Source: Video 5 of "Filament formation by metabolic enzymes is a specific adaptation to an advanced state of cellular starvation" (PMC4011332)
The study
The authors follow fluorescently tagged glutamine synthetase (Gln1), an essential enzyme that makes glutamine, in living Saccharomyces cerevisiae. Earlier work had reported that Gln1 and some other metabolic enzymes can form punctate or filamentous structures, and the authors ask how, when and why.

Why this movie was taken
The cells express Gln1-mCherry from the GAL promoter, which is on in galactose and off in glucose. They were grown in galactose, washed twice with water and starved for 4 h in phosphate-citrate buffer, pH 6; the paper calls the bright Gln1 structures present after this treatment filaments. Glucose (2%) was added at time 0, so no new Gln1 should be made during filming. Single fluorescence panel in greyscale: brightness reports Gln1-mCherry. Wide-field time-lapse; the paper's images are generally maximum projections of at least 20 planes. The printed clock runs from 10 to 248 min over 120 frames, about 2 min apart. No scale bar in the frames.

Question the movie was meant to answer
After glucose is returned, what happens to the existing Gln1-mCherry signal and to the cell, and when?

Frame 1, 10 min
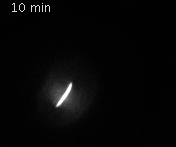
Glutamine synthetase (Gln1) uses ATP to join ammonium to glutamate, supplying the budding yeast cell with glutamine for protein and nucleotide synthesis. In growing yeast the enzyme is normally dispersed through the cytosol as ring-shaped oligomers. Starvation drains energy, so the plasma-membrane proton pump slows and the cytosol can acidify; under such conditions these oligomers are thought to stack into filaments, probably storing the enzyme in an inactive form.

Ten minutes after glucose returned, this cell still holds most of its visible Gln1-mCherry in one rod, gently bent and tapered at both ends. A rod this thick is probably a bundle of many filaments, since a single protein filament would lie far below the resolution limit. The weak haze around it may be a remaining soluble pool, but out-of-focus light from so bright a structure contributes too, and the cell's edge and any bud cannot be made out.

Glucose should restore ATP and pH within minutes while shutting off the GAL promoter, so the experiment follows old enzyme. If the rod dissolves, Gln1 should spread through the cytosol; if it is degraded, signal should vanish without that spread; if it persists, division would leave it with one cell or split it. So far the assembly has outlasted the first minutes of refeeding.

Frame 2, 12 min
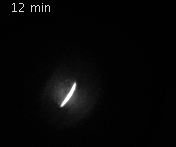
The Gln1 assembly has not measurably dissolved by 12 min: the rod keeps its length, bend and tapered ends. Rod and haze have shifted together by about the same amount, so the whole cell or the stage probably moved, and this is not evidence of the rod being transported inside the cell. If subunits were leaving quickly from the ends, the rod should shorten, and if they were leaving along its sides it should thin while the surrounding cytosol brightened; neither is visible. Slow loss could still be hidden, because the rod looks saturated in the display.

A faint curved rim now shows beside one end of the rod, possibly part of the cell's edge or the border of a vacuole that excludes the enzyme, but it is too weak to decide. Since glucose usually restores yeast ATP and cytosolic pH within minutes, disassembly probably lags behind that recovery, perhaps because tightly bundled filaments release subunits slowly.

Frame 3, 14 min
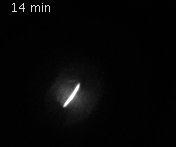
Gln1 is still held in the assembly at 14 min: the rod's length, thickness and tapered ends are essentially unchanged, so there is no sign of net subunit loss. The rod looks marginally straighter, but a slight roll or tilt of a bent bundle would do the same, so this is not evidence that it is relaxing. It has again shifted along with its haze, as expected if the whole cell or the stage moves. The haze beside the rod is at most slightly brighter, too little to count as enzyme released into the cytosol.

The faint rim noted at 12 min keeps its place near one rod end but now looks like a short, nearly straight streak. That makes a second, much thinner Gln1 filament or small bundle a plausible alternative to a cell or vacuole edge. If it is one, it should be a sensitive test of disassembly, since it holds far less enzyme and is not saturated.

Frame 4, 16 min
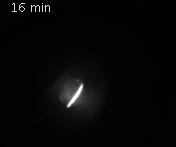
Gln1 stays in the assembly at 16 min: the rod's length and thickness match the previous frame within measurement error. Its gentle bend is clear again, so the slight straightening at 14 min was a change of view, not a lasting change in the bundle.

The faint structure near one rod end has changed more. The short streak is now a weaker arc with a small spot on it, tilted the other way and lying closer to the rod tip. A small Gln1 filament diffusing and turning in the cytosol could do this, looking like a spot when seen nearly end-on, while the large bundle, probably nearly spanning the cell, hardly turns. Shortening of that filament is possible, but one frame cannot separate it from tilt. The arc also roughly continues the rounded border of the haze, so a cell or vacuole edge remains possible. The haze border is somewhat clearer on one side of the rod, but without loss from the rod this is more likely focus than released enzyme.

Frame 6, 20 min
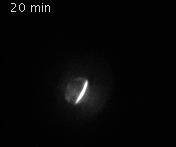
The Gln1 bundle is still one rod at 20 min, but it may be starting to lose enzyme. It is about 9% shorter than at 16 min, a loss that builds over both intervening frames, and its saturated core has shrunk further than that. A roll that tipped the rod toward the viewer could shorten its image, but it should make the rod brighter for its length rather than shrink the core, so early subunit loss is at least as likely.

The cell that holds the bundle now appears to confine it. A rounded border has become clear on one side of the rod, with a faint arc running into the rod tip, and the rod spans nearly the full width of this outline, bowing outward along its opposite side. A stiff bundle about as long as the cell is wide would probably be pressed against the cortex and bent by it. The second small filament I suggested earlier now looks less likely: the arc is better explained as a thin layer of enzyme-containing cytosol at the cell edge, possibly squeezed there by a vacuole, which would explain the darker area beneath it.

Rod and outline have shifted together and the rod has turned slightly, so the cell probably rolled. The sharper border probably reflects focus or weaker glare from the rod, so it is not by itself evidence of Gln1 release.

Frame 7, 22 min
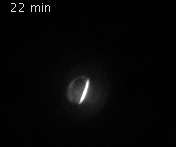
Gln1 remains mostly in its bundle at 22 min. The rod has not regained the length it lost by 20 min, even though it has turned by several more degrees, which weakens tilt as the explanation and makes early subunit loss more likely. Any further loss within these two minutes is too small to measure, and the rod's thickness and tapered ends persist.

The cell itself is now easier to read: soluble Gln1 appears to fill a thin cytosolic layer that runs almost continuously from one rod end round toward the other. This strengthens the cell-edge reading and weakens the idea of a second filament. The rounded dark area inside the layer, near one rod tip, is probably a vacuole, which would exclude cytosolic enzyme, though no vacuole marker confirms it. The bundle lies along the opposite side of this outline and has probably been carried along as the cell rolled.

The clearer rim does not by itself show Gln1 release, because weaker glare from the rod or a change of focus would sharpen it too. No bud can be identified yet.

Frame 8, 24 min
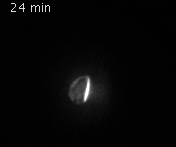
Gln1 is still mostly held in the bundle at 24 min, but it now appears to be leaving slowly, mainly from the ends. The rod is about 4% shorter than at 22 min and roughly 18% shorter than at 10 min, while its thickness has hardly changed, and the glare it throws outside the cell has weakened too. One end also looks different: the brightest part of the rod stops short of the tip that meets the cell edge, and a dimmer cap continues from it into the cytosolic rim. Subunits leaving that end could produce this, but so could cytosol filling the corner between tip and cortex. The rod has turned by about ten degrees, so a change of view may add to the shortening, but one view after another now gives a shorter rod.

The soluble Gln1 rim is sharper, with a narrow dark crescent inside it instead of the rounder dark area seen at 22 min. A vacuole viewed from another angle, or changing shape, would fit, though this remains unconfirmed. Faint signal now borders the rod's outer side too, so the bundle probably lies just inside the cell edge. Some of the rim's gain could be released enzyme, but falling glare makes it hard to measure.

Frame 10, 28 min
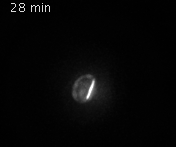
Gln1 is now clearly leaving the bundle, less than half an hour after refeeding. The rod is about 13% shorter than at 24 min and, for the first time, clearly thinner, by about 15%, so the earlier slow shortening has turned into loss along its whole body. The end with the dim cap drew back from the cortex by 26 min, and by 28 min the other end also sits slightly inside the cell edge. The cytosolic rim and the interior beside the rod have brightened by nearly a tenth over the same interval, although glare from the rod is falling, as expected if released subunits join the soluble pool rather than being degraded.

The rod looks straighter at 28 min, but it was as bent as ever at 26 min, so this may be only a change of view and does not show that the cell edge has stopped bending it. Tilt could still contribute to the shortening, but it would not readily explain thinning plus a brighter cytosol.

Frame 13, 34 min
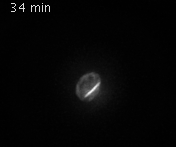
Gln1 continues to leave the bundle, now mainly by thinning. Between 28 and 34 min the rod narrows by roughly a fifth to a quarter and loses its saturated core step by step until none is left at 34 min, while its length falls by only about 5%. Subunits or whole filaments are therefore probably peeling from the sides, or individual filaments are dissolving within the bundle.

Soluble Gln1 stays at least as bright and fills the cell more evenly, which argues against simple bleaching and is compatible with release into the cytosol, although any gain is small. Small dark areas remain, probably vacuole.

The rod has also swung by roughly 25 degrees while the cell outline turned much less, and cytosol now shows on its outer side. The cell may have rolled, but a thinner bundle moving more freely inside it is also possible. No bud is evident.

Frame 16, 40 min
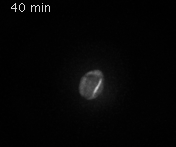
Gln1 keeps moving from the bundle into the cytosol, and the two sides of that transfer now show together. Between 34 and 40 min the rod dims and narrows steadily and shortens by about a fifth, mostly after 36 min, while the surrounding cytosol brightens by about a tenth, especially at the pole beyond one rod end and along the side opposite the rod. With the GAL promoter off, release of old enzyme explains this better than degradation or bleaching. Loss is uneven: at 40 min one end has faded to a thin tail, so filaments there have probably dissolved or peeled away first.

The rod swings back by about 20 degrees between 34 and 36 min, reversing most of its earlier turn, then holds its angle, while the cell outline turns little. That favours a thinned bundle slipping inside the cell, although a roll could contribute. It now lies beside a large, rounded, dimmer region, probably the vacuole, which may pin it against the cortex. No bud is evident.

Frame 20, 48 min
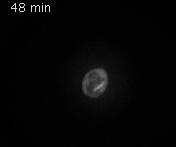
Gln1 filaments keep being lost, and the remaining bundle no longer spans the cell. Between 40 and 48 min the rod shortens by about a fifth and its peak brightness falls by more than a quarter. The biggest step in length comes between 44 and 46 min, when the end that reached the cell edge draws inward. The rod also becomes brighter in that step, as a foreshortened rod would, so part of the step is probably tilt. By 48 min, however, it is both shorter and dimmer than at 44 min, which tilt cannot explain. Shrinkage from an end has therefore probably joined the thinning.

The cytosol stays bright, including between rod and cortex, which fits dispersal of old enzyme better than destruction. It now forms a broad ring around a lobed, dimmer interior. I called this vacuole, but the nucleus could be one lobe, since an assembled Gln1 ring is probably too large to cross nuclear pores easily. The shrinking rod turns mostly by 42 min while the cell outline barely does, so it probably moves inside the cell. No bud is visible.

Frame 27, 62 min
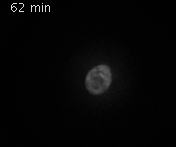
Gln1 disassembly is now nearly complete, about an hour after refeeding. The bundle thins slightly by 50 min and looks shorter by 52 min. At 54 min it is a short, bright piece against the cortex, where tilt probably exaggerates the shortening, since it stays bright. No rod is distinguishable at 58 or 60 min. At 62 min a small, faint streak lies beside the rounded dark interior, nearer the opposite pole. This is probably a remnant that had been out of focus or too weak to stand out, though cytosol squeezed between organelles could look similar.

The piece changes angle sharply between 50 and 54 min while the cell outline barely turns. A short rod meets less drag and no longer spans the cell, so it can tumble freely.

The cytosol keeps roughly its earlier brightness and becomes more even, supporting dispersal of old enzyme over wholesale degradation. The dark interior, probably mainly vacuole, keeps changing shape. The cell has not visibly budded.

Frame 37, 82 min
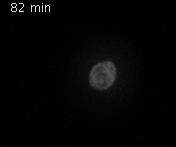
Gln1 is now essentially all dispersed: the faint streak seen at 62 min is gone in the next frame, at 64 min, and no rod reappears through 82 min. Brief spots and thin lines come and go, including one along the cortex at 78 min, but none persists, so they are probably cytosol squeezed between organelles.

The cytosol keeps nearly the same brightness for these 20 minutes, so the released enzyme is largely retained. The dim interior, probably mainly vacuole, changes shape but does not fill with signal. Because mCherry usually survives vacuolar proteases, large-scale delivery of Gln1 there by autophagy should have brightened it. Dispersal suggests that the enzyme is back as separate oligomers, though fluorescence cannot show whether it is active.

The cell has neither clearly enlarged nor budded. Starved yeast typically arrest before budding and must rebuild biosynthetic capacity before committing to division, so filament dissolution here precedes any visible return to the cell cycle.

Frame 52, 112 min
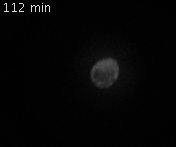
Gln1 stays dispersed from 82 to 112 min, with no rod re-forming, so dissolution is holding while glucose remains available. The cytosolic signal falls by about 15%. With no new Gln1-mCherry expected, dilution by cell growth, bleaching and slow turnover could all contribute. The cell outline becomes about 5% wider and 3% longer over the same interval, a hint that growth has resumed, though rolling or focus could account for part of it. If the cell thickened as it widened, its volume rose by roughly 13%, enough for dilution alone to explain most of the dimming.

The interior compartments rearrange more clearly than the enzyme does. By 98 min two dim regions lie apart, a darker one near the cortex and a rounder, less dark one toward one pole. At 106 min one rounded region dominates, and by 112 min a broad dim area leaves the thickest cytosol at the opposite pole. Vacuole lobes fusing or shifting would fit, and the less dark region could be the nucleus, but without markers a roll of the cell is equally possible. No bud has emerged.

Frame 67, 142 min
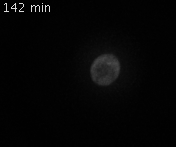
The cell now appears to be growing slowly while its Gln1 stays soluble. From 112 to 142 min the outline gains about 5% in width and 3% in length. The gain builds gradually, which strengthens the hint of growth in my previous note, although a slow roll or focus drift could still contribute. If the cell thickened similarly in depth, its volume would rise by a little over 10%.

Cytosolic Gln1-mCherry dims modestly over the same period. With the GAL promoter off, dilution of old enzyme into a larger cytosol probably explains part of this, with bleaching or slow turnover adding to it. No rod returns, and the small streak near the dim interior at 142 min is too weak to call a new filament.

The probable vacuole keeps changing shape without filling with mCherry, so bulk delivery of the enzyme there still looks unlikely. A slight notch in the cell edge at 118 min does not last, and no bud has emerged; the cell is probably still in G1, rebuilding mass before division.

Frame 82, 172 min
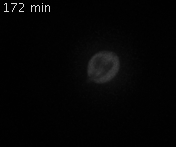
The cell has probably begun to bud, about 110 minutes after the last clear Gln1 rod was seen. A dim notch appears at one pole at 146 min and a pale patch returns there from 158 min, so the cortex was probably already changing. At 168 and 170 min pale material just projects past the outline at this site, and by 172 min it is a small, faint bump. A new bud is thin and holds little cytosol, which would explain its weak Gln1-mCherry. The bump is seen in three successive frames, but it is so small that later growth must confirm it.

The interior is also reorganising: by 172 min dim bands run along the axis toward the bump. In other budding yeast, myosin carries vacuole material along actin cables into the bud, and these bands could be such vacuole extensions, but without a marker a roll is possible.

The mother gains about 5% more in both width and length while soluble Gln1 dims by some 14%, consistent with dilution by growth plus bleaching or turnover. No filament has re-formed, so the enzyme should enter the bud in soluble form.

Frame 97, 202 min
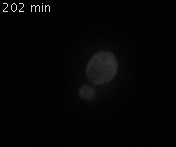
The cell has entered a division cycle: the bump seen at 172 min was a true bud, and it now grows steadily. It is a small, faint sphere at 178 min and reaches about half the mother's diameter by 202 min, or roughly an eighth of her volume if both are near-spherical. The mother barely enlarges meanwhile, so growth is now directed mainly into the bud. In budding yeast, actin cables do this by carrying secretory vesicles there.

Soluble Gln1-mCherry fills the bud, which brightens as it thickens, while the mother dims. With no new synthesis expected, the bud is probably receiving old enzyme released from the rod; bleaching could add to the mother's dimming. The dark gap between them is probably the narrow neck, not separation.

The mother's dim interior loses contrast by 202 min, perhaps through vacuole rearrangement, a roll or focus. A darker bud centre at 198 min does not persist, so vacuole inheritance remains unproven. No filament re-forms.

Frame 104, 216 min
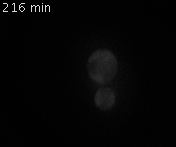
The cell keeps directing growth into its bud. The bud reaches about two-thirds of the mother's diameter by 216 min, or roughly 30% of her volume if both are near-spherical, while she stays about the same size. Mother and bud rock back and forth together, most sharply around 214 min, yet the bud stays at the same pole as the mother's long axis turns. They are therefore probably still joined by a neck, and the cell is only loosely held to its support.

Gln1 remains soluble in both compartments, and the bud is now nearly as bright as the mother. This fits old enzyme flowing through the neck, although projected brightness also rises as the bud thickens.

The mother's dim region is clear again by 210 min, so its low contrast at 202 min was temporary. The bud also shows a dim centre at times, including 210 min, which makes an inherited vacuole more plausible than I allowed, though a nucleus is possible. Completion of division is not visible.

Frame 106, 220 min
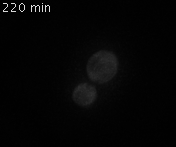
The mother and bud turn together over these four minutes, probably still joined. The bud swings nearly 40 degrees around the mother, who hardly changes position, yet the distance between their centres stays almost constant. Her long axis tilts in the same direction, keeping the bud near the same pole. This supports the neck connection I inferred at 216 min, but cells that have finished cytokinesis can stay attached through their walls, so it cannot tell us whether their cytosols are still continuous.

The bud looks rounder and broader by 220 min, mostly between 218 and 220 min. Growth is too slow to widen it by about a fifth in two minutes, so the pair has probably rolled to show a broader face; any real growth is hidden within this change. The mother's dim region also shifts and loses contrast, as expected if a vacuole is seen from a new side.

Gln1 stays soluble, with the bud at least as bright as the mother.

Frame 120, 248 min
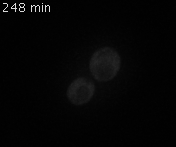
The bud keeps growing to the end of the movie and now appears to hold a large organelle. From 220 to 248 min it widens from roughly 75% to 85% of the mother's diameter, or over half her volume if both are near-spherical, while she stays about the same size. A dim sector notches the bud's mother-facing side by 226 min and is larger and deeper from 232 to 242 min, when the mother also has a dim area near the neck. By 244–248 min the bud's dim region is rounded and surrounded by Gln1-rich cytosol. It could be an inherited vacuole or a nucleus passed through the neck in anaphase; without a marker, neither nuclear division nor completed cytokinesis is shown.

Gln1-mCherry dims by about a fifth in both compartments, while the pair's combined volume rises by roughly 15%, so dilution could account for much of it, with bleaching or slow turnover adding to it. No filament returns, so the enzyme stored during starvation was mostly dispersed within about an hour of refeeding, and part of this old pool probably passed to the bud in soluble form.

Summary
Gln1 makes glutamine from glutamate and ammonium. In starved yeast, low energy and cytosolic acidification are thought to make its oligomers stack into filaments that store inactive enzyme [PMC13142944]. Here one thick rod, probably a bundle of filaments, nearly spans the cell and bows along its edge. It keeps its length to about 14–16 min after glucose returns, then shortens gradually, by roughly 18% at 24 min and 30% at 28 min. From 28 to 34 min it mainly thins, and afterwards it loses length, width and brightness together. Meanwhile the cytosol around dim organelles brightens, so old enzyme is apparently being released. No clear rod remains at 58–60 min, and the last possible remnant is gone by 64 min.

Gln1 then stays soluble. The cell enlarges slowly, measurably between 82 and 112 min and faster after that, and a bud projects by about 170 min. By 248 min the bud has about 85% of the mother's diameter and contains soluble Gln1-mCherry, probably including enzyme once held in the rod.

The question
For this cell, the movie clearly shows that the existing Gln1 assembly disappears after glucose returns, between about 16 and 64 min, and that the cell later grows and buds. The 12, 28 and 48 min frames show a full-length rod giving way to shorter, thinner ones within brighter cytosol; 142 min shows only dispersed enzyme, and 172 and 248 min show the bud. In two related movies of refed cells, the rods likewise fade, from the first frames at 5 min, and are gone between about 25 and 50 min.

Dissolution rather than degradation is well supported but only partly proven. Signal beside the rod rises as the rod shrinks, even though its glare is falling, and the total recorded signal drops by only about 15% while the rod disappears. The saturated early rod makes that drop an underestimate, and residual synthesis or mCherry maturation could add signal. One cell without an unfed control cannot prove that glucose caused this, that Gln1 regained activity, or that dissolution permits division.

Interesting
1. Loss of the bundle is gradual and slow: it starts within about 20 min but takes nearly an hour to finish. In yeast, cytosolic pH is reported to recover within about 2 min of glucose, while CTP synthase filaments need about 30 min or longer to disassemble [PMC8641951] and eIF2B filaments less than 10 min [PMC7358136]. So pH recovery alone probably does not set the pace; slow release from a thick bundle might. The slowness is clear, the mechanism uncertain. Filming a cytosolic pH sensor and unsaturated Gln1 together, in bundles of different thickness, would test this.

2. As it thins, the rod swings back and forth by 20–25 degrees while the cell outline barely turns, suggesting that a long, thick bundle is trapped by the cell edge and a thinner one is freed. I am only moderately confident, since rolling confuses single views, and the rod's bend does not relax steadily as it shortens. Three-dimensional imaging with membrane and vacuole markers would decide.

3. Late dimming may be mostly dilution: from 48 to 248 min, the combined volume of mother and bud rises roughly 2.6-fold, assuming near-spheroidal shapes, and the cytosolic signal falls by about the same factor. If so, old Gln1 is long-lived and shared with daughters. My confidence is limited because bleaching is unmeasured. Integrated fluorescence with bleaching controls, or photoconverted Gln1, would test this.

